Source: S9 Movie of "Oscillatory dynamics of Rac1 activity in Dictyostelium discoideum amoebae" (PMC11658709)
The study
The authors film the small GTPase Rac1 in its active form, and its effector DGAP1, in unstimulated vegetative Dictyostelium cells, and build a reaction-diffusion model of how the two proteins distribute along the cell membrane. Active Rac1 regulates actin polymerisation; DGAP1 binds active Rac1 and works with actin-bundling proteins.

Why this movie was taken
It is one example from a set of AX2 cells co-expressing two probes, DPAKa(GBD)-DYFP, which binds Rac1-GTP, and mRFP-DGAP1. The same cell is shown twice: upper panel magenta, lower panel green. The panels carry no labels; from the order used in the paper's figures, the upper is most likely the active Rac1 probe and the lower DGAP1. Colours are display colours. Confocal microscopy, one optical section about 1 µm thick. The printed clock runs from 0 to 190.92 s over 149 frames, about 1.3 s apart. No scale bar is visible in the frames supplied.

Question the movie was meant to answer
How are active Rac1 and DGAP1 distributed around the cell edge over time, and how do the two distributions relate to each other?

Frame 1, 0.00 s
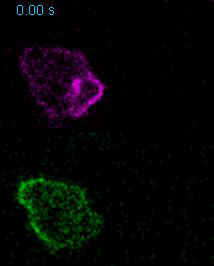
This vegetative Dictyostelium amoeba is already polarised at its cortex, with active Rac1 on one side and DGAP1 mostly on the other. Rac1 is a membrane-anchored switch: exchange factors load it with GTP, GAPs turn it off, and in its active form it promotes branched actin assembly through the SCAR/WAVE complex, as known from other work. DGAP1, an IQGAP-related protein, also binds Rac1-GTP, but recruits cortexillins, which bundle actin and stiffen the cortex. Both proteins exchange between cytosol and membrane, so the two domains can form and move without any external cue.

Taking the upper panel as the Rac1-GTP probe, active Rac1 lines the blunt, pointed bulge of the cell, which is probably a protruding front. DGAP1 is weak there and strongest along the opposite end and adjoining flank, where the Rac1 probe is close to cytosolic level. Because DGAP1 needs active Rac1 to bind, the probe may miss a Rac1 pool already occupied by DGAP1.

A bright internal patch of Rac1 probe behind the front could be the base of a macropinocytic cup or an internal membrane; one section cannot decide. The movie will test whether this opposition persists as the domains move.

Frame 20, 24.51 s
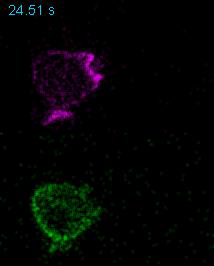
The cell has split one broad active-Rac1 front into two separate domains, and DGAP1 has spread into the cortex between them. Active Rac1 falls abruptly on the lower flank of the pointed front at about 10 s, from nearly twice the cell-interior level to about equal, while the upper flank stays rich in it. DGAP1 then builds up on that vacated flank over the next 5 s or so, from the rear and around the lower end, reaching about one and a half times the interior level by 16 s. The opposition thus persists as the domains move. Probably local inactivation lets Rac1 leave, and DGAP1-cortexillin complexes then stabilise the quieter cortex.

From about 18 to 20 s a second Rac1-rich protrusion appears at the lower end and brightens within seconds. DGAP1 is concentrated at its base and only weak within it, suggesting that new membrane is pushed out past the older cortex. The remaining front folds into a concave edge between two projections, perhaps a ruffle or macropinocytic cup.

The internal patch looked briefly ring-like, then was gone by about 9 s, which suits a short-lived cup or vesicle, though it may have left the section.

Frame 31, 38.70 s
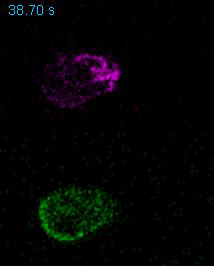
The cell has given up one of its two fronts and returned to a single Rac1 axis. The lower protrusion still holds strong active Rac1 at 27 s, dims sharply by about 30 s and is gone by 33 to 34 s. DGAP1 forms a continuous arc across its base as it withdraws, and by the end makes a smooth crescent around the rear and lower flank. Probably the two fronts compete for a shared pool of Rac1 or its activators, and the loser is reabsorbed into cortex held by DGAP1-cortexillin complexes. That need not mean DGAP1 drives the withdrawal: in other work DGAP1 suppresses actin polymerisation and restrains myosin II recruitment (PMC13299636). Lifting out of the optical section could explain part of the fading, but not the rounded outline of DGAP1.

The surviving front advances further than the rear, so the cell elongates. Its concave, Rac1-rich edge deepens, then crumples by 36 s into a dense patch and an arc reaching inside the cell, where DGAP1 is not enriched. This favours a closing macropinocytic cup, though no sealed vesicle is visible and folding ruffles remain possible.

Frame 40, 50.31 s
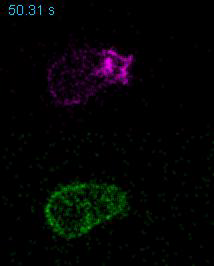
The cell is committing to a single front and travelling with it. Active Rac1 withdraws from the upper flank and gathers in the tip, which sharpens into a narrow projection by 43 to 46 s. Within the next 3 s the tip broadens into a concave Rac1-rich edge, while a dense Rac1 patch stays behind it. The rear also advances now, so the whole body translocates, probably by Rac1-driven actin assembly in front and cortical contraction behind.

DGAP1 spreads from its rear crescent along the upper flank that active Rac1 has left, and becomes a more even rim that weakens at the newest protrusion. A faint Rac1 rim at the rear by 50 s suggests the opposition is graded, not absolute.

The gap between patch and edge shows no clear hole in DGAP1, so it is probably cytoplasm: the patch may be old folded or internalised membrane left behind as a new ruffle formed. Closure of a macropinocytic cup remains unproven.

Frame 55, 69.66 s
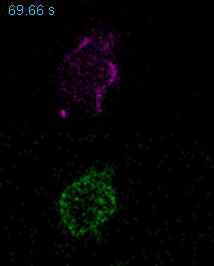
The cell abandons its single front and breaks into several small protrusions, so the commitment I described in the last note was only temporary. The dense Rac1 patch disperses by about 57 s, leaving a smooth active-Rac1 crescent at the tip and, briefly, along the lower flank. Yet the tip slowly draws back while the rear keeps advancing, so the cell rounds up. Active Rac1 alone is therefore not enough for net advance here; contraction, membrane tension or weak adhesion could outweigh actin assembly.

As the crescent shrinks, new Rac1-rich sites appear: a short-lived projection below the rear near 59 s, then the upper flank and lower front edge from about 66 to 67 s. The Rac1 signal over the whole section falls by nearly half between about 46 and 65 s, mostly from the cortex and patch, since the cytosolic level falls only slightly. Most of this loss comes before the flank sites appear, so it looks more like a general fall in Rac1 activity in this plane, or membrane leaving it, than one fixed pool shared among rivals. The flank sites perhaps arise once the old front no longer dominates.

DGAP1 persists at the rear but now also rims the fading front, so the domains overlap, perhaps as DGAP1 moves in; the opposition around the edge is weakest near 63 s. The isolated Rac1 spot lacks DGAP1 and may be a thin projection cut by the section.

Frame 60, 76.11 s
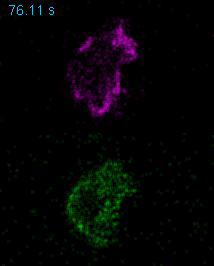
The cell resolves its scattered Rac1 sites into two strong protrusions on either side of the old front and restores its front-rear opposition. From about 72 s active Rac1 thickens along the lower front edge and rounds the lower end. Near 73 s the upper front corner begins to bulge, and by 76 s it is a bright, ragged projection. A thin Rac1 line joins the two across the old front, which stays put, leaving a concave edge. Positive feedback on Rac1 activation probably amplified these sites; the signal's recovery argues against bleaching as the main cause of the earlier dimming.

DGAP1 is brightest along the middle of the old front at about 71 s, as active Rac1 there fades to a thin line, and it stays as a patchy rim in this recess to 76 s. It is weak in both new protrusions and persists as a crescent at the advancing rear. The old front has thus become partly DGAP1-lined cortex that holds still while new fronts grow beside it, as happened between the two fronts near 20 s.

The upper-flank Rac1 stripe persists without protruding, so activity alone again does not ensure extension. DGAP1 thins beneath it to about half the cell-interior level by 72 s, the reverse exchange. The isolated spot draws in to the lower rear cortex by about 75 s, supporting a retracting thin projection.

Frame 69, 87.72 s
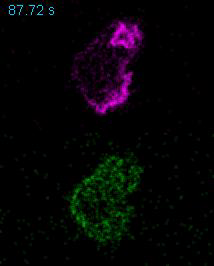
The cell now sustains two strong active-Rac1 fronts side by side while clearing Rac1 activity from the flank and rear. The lower front first puts out ragged points at 77 to 80 s, which merge into a broad, advancing band by about 85 s. Both fronts brighten together, so rivalry for a shared pool does not quickly pick a winner here; positive feedback probably sustains each, perhaps fed by Rac1 released elsewhere.

The upper-flank Rac1 stripe fades from about 80 s and is lost by 84 to 85 s, when DGAP1 forms a clearer rim there. This repeats the earlier replacement of Rac1 by DGAP1. The rear DGAP1 crescent persists, and DGAP1 is not enriched at either front.

The upper projection reorganises from a filled patch into a V at 83 s, then a near-ring with a dimmer centre. DGAP1 also seems to thin there, which would suit a macropinocytic cup holding outside fluid, but noise and folded ruffles leave this open, and no sealed vesicle is visible.

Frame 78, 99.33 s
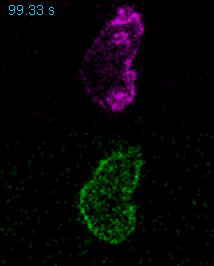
The cell turns its upper front over, leaving the old Rac1-rich structure behind as a new leading edge pushes past it. The near-ring closes into a dense patch by about 93 s; by 95 s a fresh active-Rac1 rim lies ahead, and the tip keeps extending. The remnant looks like a small ring at 98 s, then begins to fragment. This favours a macropinocytic cup that closed and is losing active Rac1, but DGAP1 shows no matching hole, so collapsed ruffle membrane remains possible.

The lower front loses its sharp Rac1 band around the lower end from about 92 s. Rac1 signal there spreads inward and gathers into a patch, while the lower end rounds and barely advances; perhaps its ruffle is folding in. A sharp Rac1 line remains on the side facing the recess, and it brightens along the recess itself from about 94 s. The upper front thus gains the lead, and the rear follows.

DGAP1 keeps its rear crescent and by 99 s rims the upper flank, lower end and sides of both lobes, but stays weak at the newest tip. It overlaps the weakening lower Rac1 domain, as it did when the earlier front faded, so DGAP1 seems excluded mainly from young, growing fronts.

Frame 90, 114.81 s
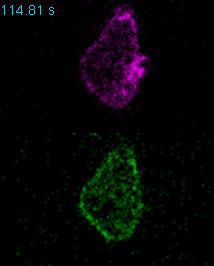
The cell starts a new front in the old recess between its two lobes, and both earlier fronts weaken. The active-Rac1 line there thickens into a bulge from about 102 s, fills the recess by about 110 s, then pushes out as a ragged protrusion by 115 s. Positive feedback probably amplified Rac1 activity already present at this site. DGAP1 is sparse in the recess at first; later it forms a patchy rim across the protrusion's base but barely enters its tips, so the new front again seems to extend past older cortex.

The upper front keeps a Rac1-rich cap that no longer advances, but between about 99 and 105 s it sends out a narrow, Rac1-rich projection with little DGAP1. This runs beyond the recorded field, so its full length is unknown; it fades by about 110 s and the cap narrows. The ring-like remnant behind the cap disperses by about 107 s. The lower patch shrinks to a spot by 112 s and is lost by 115 s, suiting inactivation on internalised membrane, or departure from the section.

The DGAP1-rich rear hardly moves, so the cell is reorienting rather than travelling. A faint Rac1 rim at the rear from about 110 s again makes the opposition graded.

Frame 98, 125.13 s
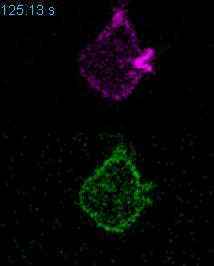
The cell concentrates its active Rac1 into the front that arose in the recess, while the rest of the body rounds up. The broad Rac1 signal behind this front and toward the lower lobe shrinks. By about 119 s the protrusion is forked, and by 124 s its two prongs share a dense base. The fork could be a small macropinocytic cup cut in section, or two separate ruffles; its length changes little after 119 s.

The upper front loses most of its Rac1 cap by 119 to 121 s, but a compact patch returns at 124 s in a narrowing projection. This front is therefore weakened, not extinguished.

The lower end draws back, and the rear barely moves. DGAP1 becomes a nearly continuous rim that by 125 s crosses the bases of both protrusions, with fainter signal inside them. A similar arc accompanied withdrawal of the lower protrusion near 30 s, but here it also underlies a strong front. It probably marks older, cortexillin-bundled cortex rather than retraction itself.

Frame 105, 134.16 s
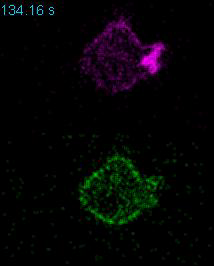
The cell settles on the fork-shaped front and takes back its upper rival, returning to one dominant active-Rac1 axis. The compact Rac1 patch in the upper projection fades by about 128 to 129 s. Its tip then shortens and blunts, leaving only weak Rac1 by 134 s under a smooth DGAP1 arc, so its recovery near 124 s was brief. This suits competition for Rac1 or its activators, though that remains a guess.

The surviving fork moves outward, its upper prong lengthening most between 126 and 132 s. The lower end draws in while the rear barely moves, so the body reshapes more than it travels. By 133 to 134 s the gap between the prongs narrows into a dense patch, which fits a macropinocytic cup folding inward or closing, but also merging ruffles.

The DGAP1 rim across the fork's base breaks up, and patchy DGAP1 signal enters the protrusion. Probably the older cortex there disassembles and cytoplasm follows the front, while DGAP1 remains a rim around most of the body.

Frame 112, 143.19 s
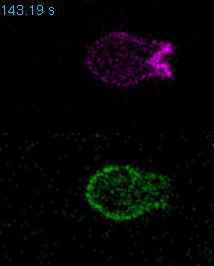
The cell reopens its fork into a wide cup-like front and aligns its whole body behind it. The dense active-Rac1 patch opens after about 137 s, and by 139 s a V of Rac1 lines the concave edge between two prongs, its apex pointing into the cell. DGAP1 signal also divides around this notch, so the gap probably holds outside medium. This fits an open macropinocytic cup, whose inner membrane is known from other work to carry active Rac, though paired ruffles remain possible. The narrowing I described at 134 s was therefore not lasting closure.

The upper projection keeps a weak Rac1 tip until about 142 s, then is smoothed into the flank. The neck widens as the front advances, the rear follows slightly, and the body becomes oval, probably because contraction drives cytoplasm forward.

DGAP1 strengthens as a rear crescent and stays weak at the cup edge. A short DGAP1 line at the upper shoulder may be a remnant of the old cortex across the base.

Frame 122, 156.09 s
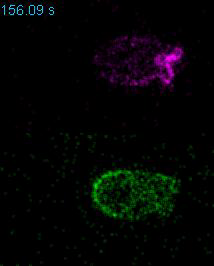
The cell keeps its single front and crawls behind it: front and rear advance together, and the narrow neck fills out until the body is a blunt cylinder. This is the sustained travel that earlier fronts failed to maintain, probably because actin assembly in front is now matched by contraction behind.

The cup-like front keeps remodelling. Its active-Rac1 V becomes a hook by 147 s, then a zigzag as the upper prong lengthens. By 152 to 156 s the notch has collapsed into a dense patch joining the upper lobe to a thin lower arm. A cup folding shut fits, but so do merging ruffles, and no separate vesicle appears.

Active Rac1 also rises modestly along the lower flank from about 150 s, without visible protrusion. DGAP1 there becomes patchy by 156 s while its rear crescent persists, the reverse of the earlier replacements. DGAP1 now also edges the upper front corner, so exclusion there is incomplete.

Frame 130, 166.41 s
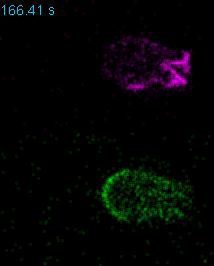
The cell keeps crawling behind its single front, front and rear advancing about equally, while the front reopens its folded notch. The dense active-Rac1 patch at 156 s therefore did not mark lasting cup closure. By 160 s Rac1 lines a sideways V between two prongs. By 165 to 166 s the lower prong has broadened and the upper tip has bent across the mouth toward it, nearly enclosing a Rac1-poor space. This resembles the lips of a macropinocytic cup approaching each other; DGAP1 is thinned there at 165 s but shows no clear hole at 166 s, so folded ruffles remain possible.

Active Rac1 on the lower flank condenses into a short bright stripe. It stays nearly stationary while the cell moves past it, so it shifts rearward relative to the body, perhaps on cortex held by the substrate. It still does not protrude.

DGAP1 keeps its rear crescent, which ends near the stripe, while its rim becomes patchy farther forward. Opposition thus holds locally as well as between front and rear.

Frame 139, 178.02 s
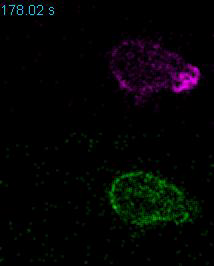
The cell keeps crawling but narrows its front and turns it toward the lower side. The nearly enclosed space collapses by about 168 s, and by 170 s an active-Rac1 arc lies ahead of a dense inner patch. This patch trails inward as a blunt stripe, then fades by 174 to 175 s, repeating the turnover seen near 95 s. It suits cup membrane being internalised and losing active Rac1, but the DGAP1 signal shows no clear matching vesicle, so folded ruffles remain possible. By 178 s the remaining front is a compact, looped Rac1 domain.

DGAP1 forms a stronger rim along the upper front shoulder and across much of the front's base, probably stabilising the cortex the front has left.

The lower-flank Rac1 stripe broadens, dims and ends as a small spot at the lower rear, where DGAP1 is thin; DGAP1 now lines the flank ahead of it. Local replacement thus recurs. A faint projection below this flank from about 174 s carries little of either probe, perhaps a retraction fibre or a thin protrusion.

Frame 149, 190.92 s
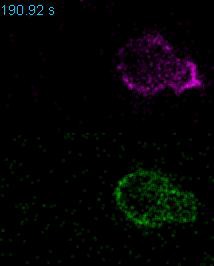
The cell keeps one active-Rac1 front to the end, but forward travel stalls. The looped domain opens by about 181 s into a smooth Rac1 arc ahead of a dimmer inner patch. From 184 s the arc becomes an angular edge with a pointed lower corner, while the patch looks faintly ring-like, then disperses by 191 s. This again suits internalised macropinocytic membrane losing active Rac1, but no matching hole in DGAP1 proves a vesicle.

The front gains almost no ground while the rear still moves up, so the body shortens and rounds; contraction probably now outpaces extension. A weak Rac1-bearing bulge with little DGAP1 forms on the upper flank, and the faint lower projection withdraws.

DGAP1 keeps its rear crescent, while its line across the front's base breaks up and diffuse signal fills the lobe, as near 134 s. Active Rac1 at the lower rear widens into a stripe again over the last 5 s. It lies at first where DGAP1 is thin, but DGAP1 rises along it from about 188 s, so the two overlap at the end. In other work, wild-type cells occasionally show active Rac at the rear, mostly on fronts swept back as the cell moves (PMC6926487), which could explain it here. The movie thus supports a shifting, graded opposition, with DGAP1 commonly replacing fading Rac1, rather than strict exclusion.

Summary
Active Rac1 and DGAP1 form two mobile cortical domains, both exchanging with the cytosol. From other work, Rac1-GTP drives branched actin through SCAR/WAVE, while DGAP1 binds Rac1-GTP, recruits the actin-bundling cortexillins and suppresses actin polymerisation, perhaps by sequestering active Rac1 (PMC13299636). With no added stimulus, this cell remade its front repeatedly. It began with one Rac1-rich front opposite DGAP1 (0 s), formed a second near 20 s and withdrew it by 34 s. It followed one front until about 50 s, then rounded up as cortical Rac1 signal fell by nearly half, leaving scattered, weak sites (65 to 70 s). Two fronts grew from about 72 s and coexisted to about 92 s. A new one arose in the recess between them (102 to 115 s) and won by 134 s. The cell then aligned behind a forked front (143 s) and crawled until about 178 s, before stalling with its front still Rac1-rich (191 s). Positive feedback on Rac1 and competition for a shared pool could explain these changes, but the movie tests neither, and the dimming before 65 s came before most rival sites appeared.

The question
Largely answered for this cell. Taking the upper panel as the Rac1-GTP probe, active Rac1 concentrates at young protrusions, and DGAP1 at the rear and flanks; 0 and 143 s show this best. The two signals are negatively correlated around the edge in every frame, least so near 63 s. The domains move together: DGAP1 fills cortex that Rac1 leaves (lower flank, 10 to 16 s; old front, about 71 s; upper flank, 84 to 85 s) and thins where Rac1 rises (upper flank, by 72 s). The opposition is graded, since the two overlap at the fading front (63 to 70 s) and, finally, at the lower rear (191 s). It is not obligatory either: another movie of this study shows both probes enriched at the same pole. One cell and one optical section cannot show how common this is, or what causes it. The Rac1 probe may also miss Rac1 already bound by DGAP1.

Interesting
1. DGAP1 sometimes forms an arc across a protrusion's base (30, 125 and about 178 s). It may mark older, bundled cortex that new membrane has pushed past. The arc is clear; its meaning is moderately likely. Image cortexillin and F-actin with DGAP1, and repeat in cortexillin-null cells.

2. Dense or ring-like Rac1 patches are left behind renewed fronts and fade within seconds (95 to 107 s, 170 to 175 s, 184 to 191 s). They could be macropinocytic membrane losing active Rac1; in other work released macropinosomes quickly lose their F-actin coat and PIP3 (PMC7614961). I am moderately unsure, since DGAP1 shows no clear matching hole. Fluorescent dextran in the medium and fast volumetric imaging would separate sealed vesicles from folded ruffles.

3. Rac1 stripes on the flanks did not visibly protrude (upper flank, 67 to 84 s; lower flank, about 150 to 178 s), and the latter stayed nearly fixed until about 170 s as the cell passed. DGAP1 was locally thinned under both while they were bright. Rac1 activity may need a partner such as SCAR to push, or may sit at adhesions. The observation is fairly sure, the cause a guess. Co-image SCAR and an adhesion marker such as paxillin using TIRF.

